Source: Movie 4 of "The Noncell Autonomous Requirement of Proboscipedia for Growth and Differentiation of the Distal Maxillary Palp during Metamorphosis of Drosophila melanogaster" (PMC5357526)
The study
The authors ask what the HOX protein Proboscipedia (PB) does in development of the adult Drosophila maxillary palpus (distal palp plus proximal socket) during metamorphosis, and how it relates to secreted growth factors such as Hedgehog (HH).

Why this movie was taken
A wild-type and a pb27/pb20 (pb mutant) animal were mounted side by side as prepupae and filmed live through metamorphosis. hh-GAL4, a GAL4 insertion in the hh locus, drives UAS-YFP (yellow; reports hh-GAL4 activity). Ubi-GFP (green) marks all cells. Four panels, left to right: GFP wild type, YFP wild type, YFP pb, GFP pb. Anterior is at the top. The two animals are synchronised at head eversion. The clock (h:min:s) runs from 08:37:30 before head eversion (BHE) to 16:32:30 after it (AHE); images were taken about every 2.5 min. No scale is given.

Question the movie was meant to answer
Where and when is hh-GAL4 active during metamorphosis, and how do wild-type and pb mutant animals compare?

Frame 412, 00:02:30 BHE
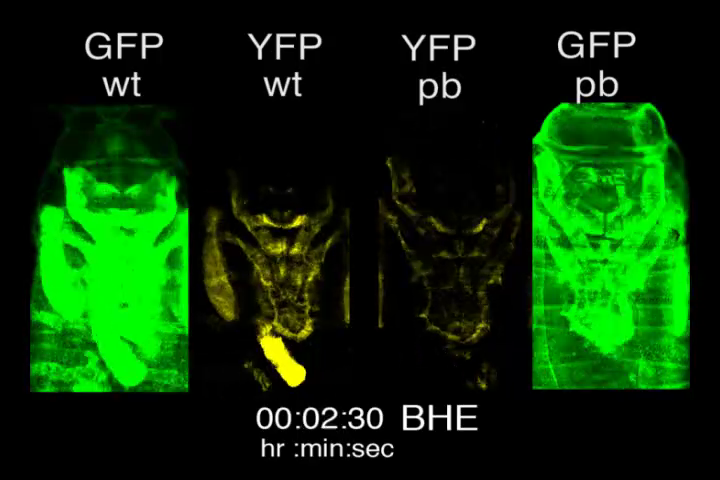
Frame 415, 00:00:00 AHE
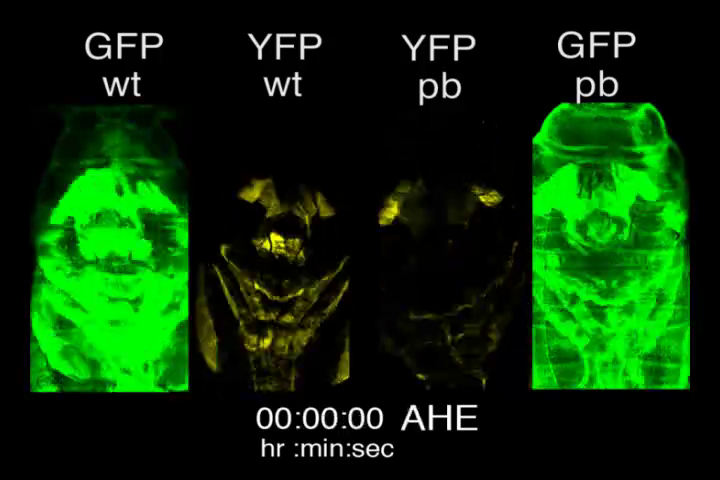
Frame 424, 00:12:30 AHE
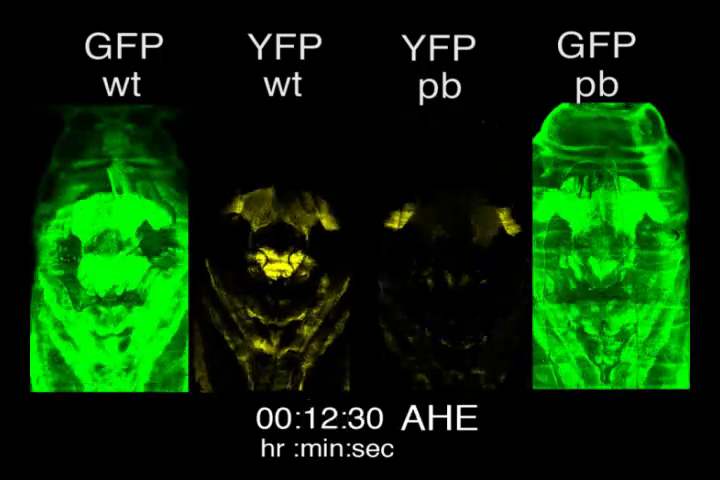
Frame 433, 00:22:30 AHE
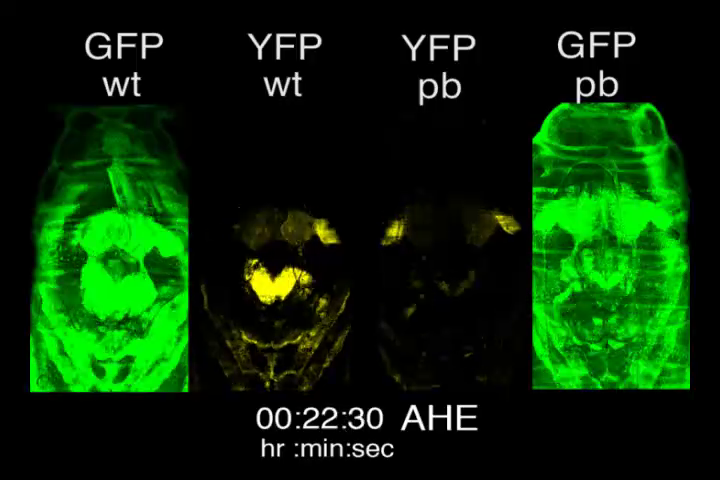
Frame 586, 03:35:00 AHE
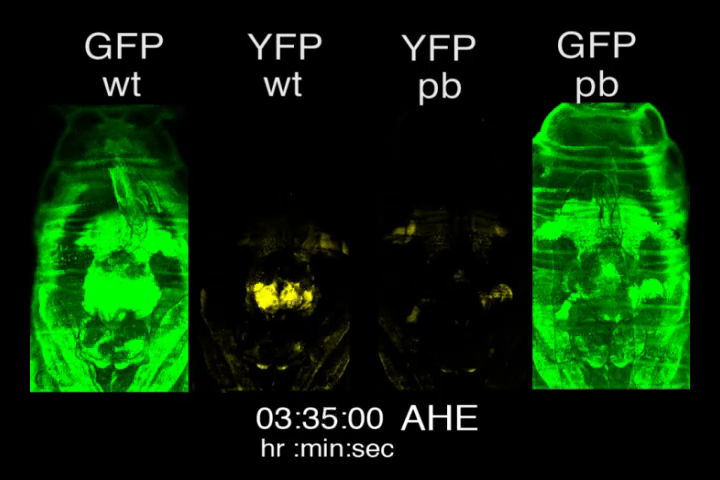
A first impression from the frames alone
Mutant mouthpart lobes lie apart within the first hour after eversion, long before any palp can be recognised. Seen: wild-type mouthparts form one broad block across the midline. In pb, a narrow central wedge and small side lobes are present at 00:12:30, and by 00:42:30 two lobes lie well out to the sides. They stay apart to the end, about 16 h later. Known: labial discs normally join at the midline to form the proboscis, and pb loss turns labial palps toward leg. Inference: PB may be needed for the two labial primordia to adhere or fuse, so that eversion pressure splays unjoined primordia. That would be a mechanical defect preceding visible appendage identity.

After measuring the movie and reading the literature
Mutant mouthpart lobes appear late and unevenly
In two filmed flies lacking the gene proboscipedia, three side lobes became visible near the mouthparts about 20 to 47 minutes after the head turned out, two of them between one viewed frame and the next, but what the lobes are, why they appear and whether the tissue was ever unjoined were not tested.

What cannot be tested comes first. No marker identifies labial tissue here, and the joining of pb labial discs before or during eversion cannot be resolved. Neither the first reader's adhesion idea nor any release mechanism is tested.

What is seen: PB makes labial discs form proboscis; without it they form legs (Fig. 1B). In the main pb animal small side pieces are present 12 min after eversion, a left lobe projects by about 22 min and a right lobe by about 42 min, and both stay lateral. Movie 3, a second pb animal with wg-GAL4, shows a banded, elongate left lobe at about 47 min and no visible right one. So there are 3 lobes in 2 of 2 mutants. Two of three arise within one decoded step (GFP 145 to 185; 55.6 to 89.5). The main left lobe does not: its YFP rises a little at 430-433 and its GFP most at 439-442.

The wild-type half of the comparison is mixed. The broad block overlaps bright hh-GAL4 signal, and the paper says dying glands obscure the mouthparts for hours and that pb glands lack hh-GAL4. Yet as YFP falls about 70 % by 5 h, block GFP falls only from 200 to 189, and one broad object persists to 12 h. Gland light inflates the early contrast but does not create all of it. Only one wild type, in Movie 3, is readable early; it has no lobe.

Other measurements count against a strong reading. Time-zero lobe regions are full of other tissue. Control regions show steps of up to 20 grey levels. Midline brightness cannot show joined epithelium.

The favoured explanation, at about 0.55, is that these are leg-transformed labial appendages coming into view late and unevenly. Splaying of unjoined primordia is less favoured, because two of three projections arise well after eversion and at different times, but it stays possible at about 0.2; herniated or displaced tissue is as likely. Sudden freeing resembles normal leg-disc eversion, an analogy only.

The source's Fig. 6, the figure of this experiment, shows the lateral masses at 16 h without marking them, and the text does not time them. What is left as new is timing and asymmetry in two animals. A limited open-access search found no description, but older papers were not reachable. This is a small lead on a well-known phenotype.

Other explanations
1. Unjoined primordia splayed at eversion (about 0.2). FOR: side pieces already at 12 min; split pb versus one broad wt object persists at 6-12 h after gland YFP fades. AGAINST: in 2 of 3 lobes the lateral projection arises in one decoded step well after eversion, on different sides at different times; in Movie 3 a midline wg-GAL4 body persists, though this does not prove labial joining. Cannot be excluded.

2. Displaced fat body, gland debris or tissue herniating from unhealthy epithelium (about 0.2). FOR: sudden, one-sided, blunt; authors note mutant mouthpart cells not very healthy. AGAINST: persistent, carrying hh- or wg-GAL4 reporter, seen in 2 of 2 mutants.

3. Reduced maxillary palps (about 0.05). AGAINST: Fig. 6G arrows the palps as separate, more medial spots.

4. Comparison artefact: gland light makes the early wt mouthparts look more solid (about 0.6 as a contributor). FOR: YFP overlap; paper says gland histolysis obscures mouthparts for hours. AGAINST: wt GFP block stays broad as YFP falls about 70 %. Does not explain the pb lobes.

5. Focus or rotation bringing an existing lobe into view. FOR: projections only; control regions show small steps. AGAINST: other structures keep their places in the same frames. Not excluded.

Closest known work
Nearest: PMC5357526 (source, opened). Same animals, wt disc fusion, gland masking, transformed adult mouthpart and the lateral masses visible in Fig. 6. Left as new: only when the lobes become visible and that the two sides differ.
PMC8580299 (passages opened): pb deletion gives labial palps partly transformed into first legs. Same end phenotype; no timing of pb-null labial extension in the passages read.
PMC6589077 (passages opened): normal leg discs elongate, stall and evert when the peripodial layer opens. An analogy only; different tissue, stage and genotype.
PMC9836018 (search listing only). Abzhanov 2001 (seen only as a citation in PMC8580299, not opened). Older non-open pb papers could already describe this.

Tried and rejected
Wt versus pb lobe separation by GFP mask: wt block saturated and mixed with gland signal early. YFP/GFP panel alignment: correlations 0.28 and 0.43, so no colocalisation was scored. First left-lobe ROI in the main movie: contaminated by leg and body wall; a tighter GFP ROI put its largest step at 439-442, later than the YFP rise, so the single-step claim was withdrawn for that lobe. Robust z alone: control regions reached 13-17, so it was not used as proof. Midline coverage as a test of joining: rejected as too coarse. Pre-eversion labial apposition: not resolvable in pb. Movies 1 and 2 as wt controls: gland too bright.
Withdrawn from my first draft: that the base was shown to be joined, that nothing was at the lobe sites at time zero, that the Movie 3 right side never changes, and that wt absence counts in 3 animals.

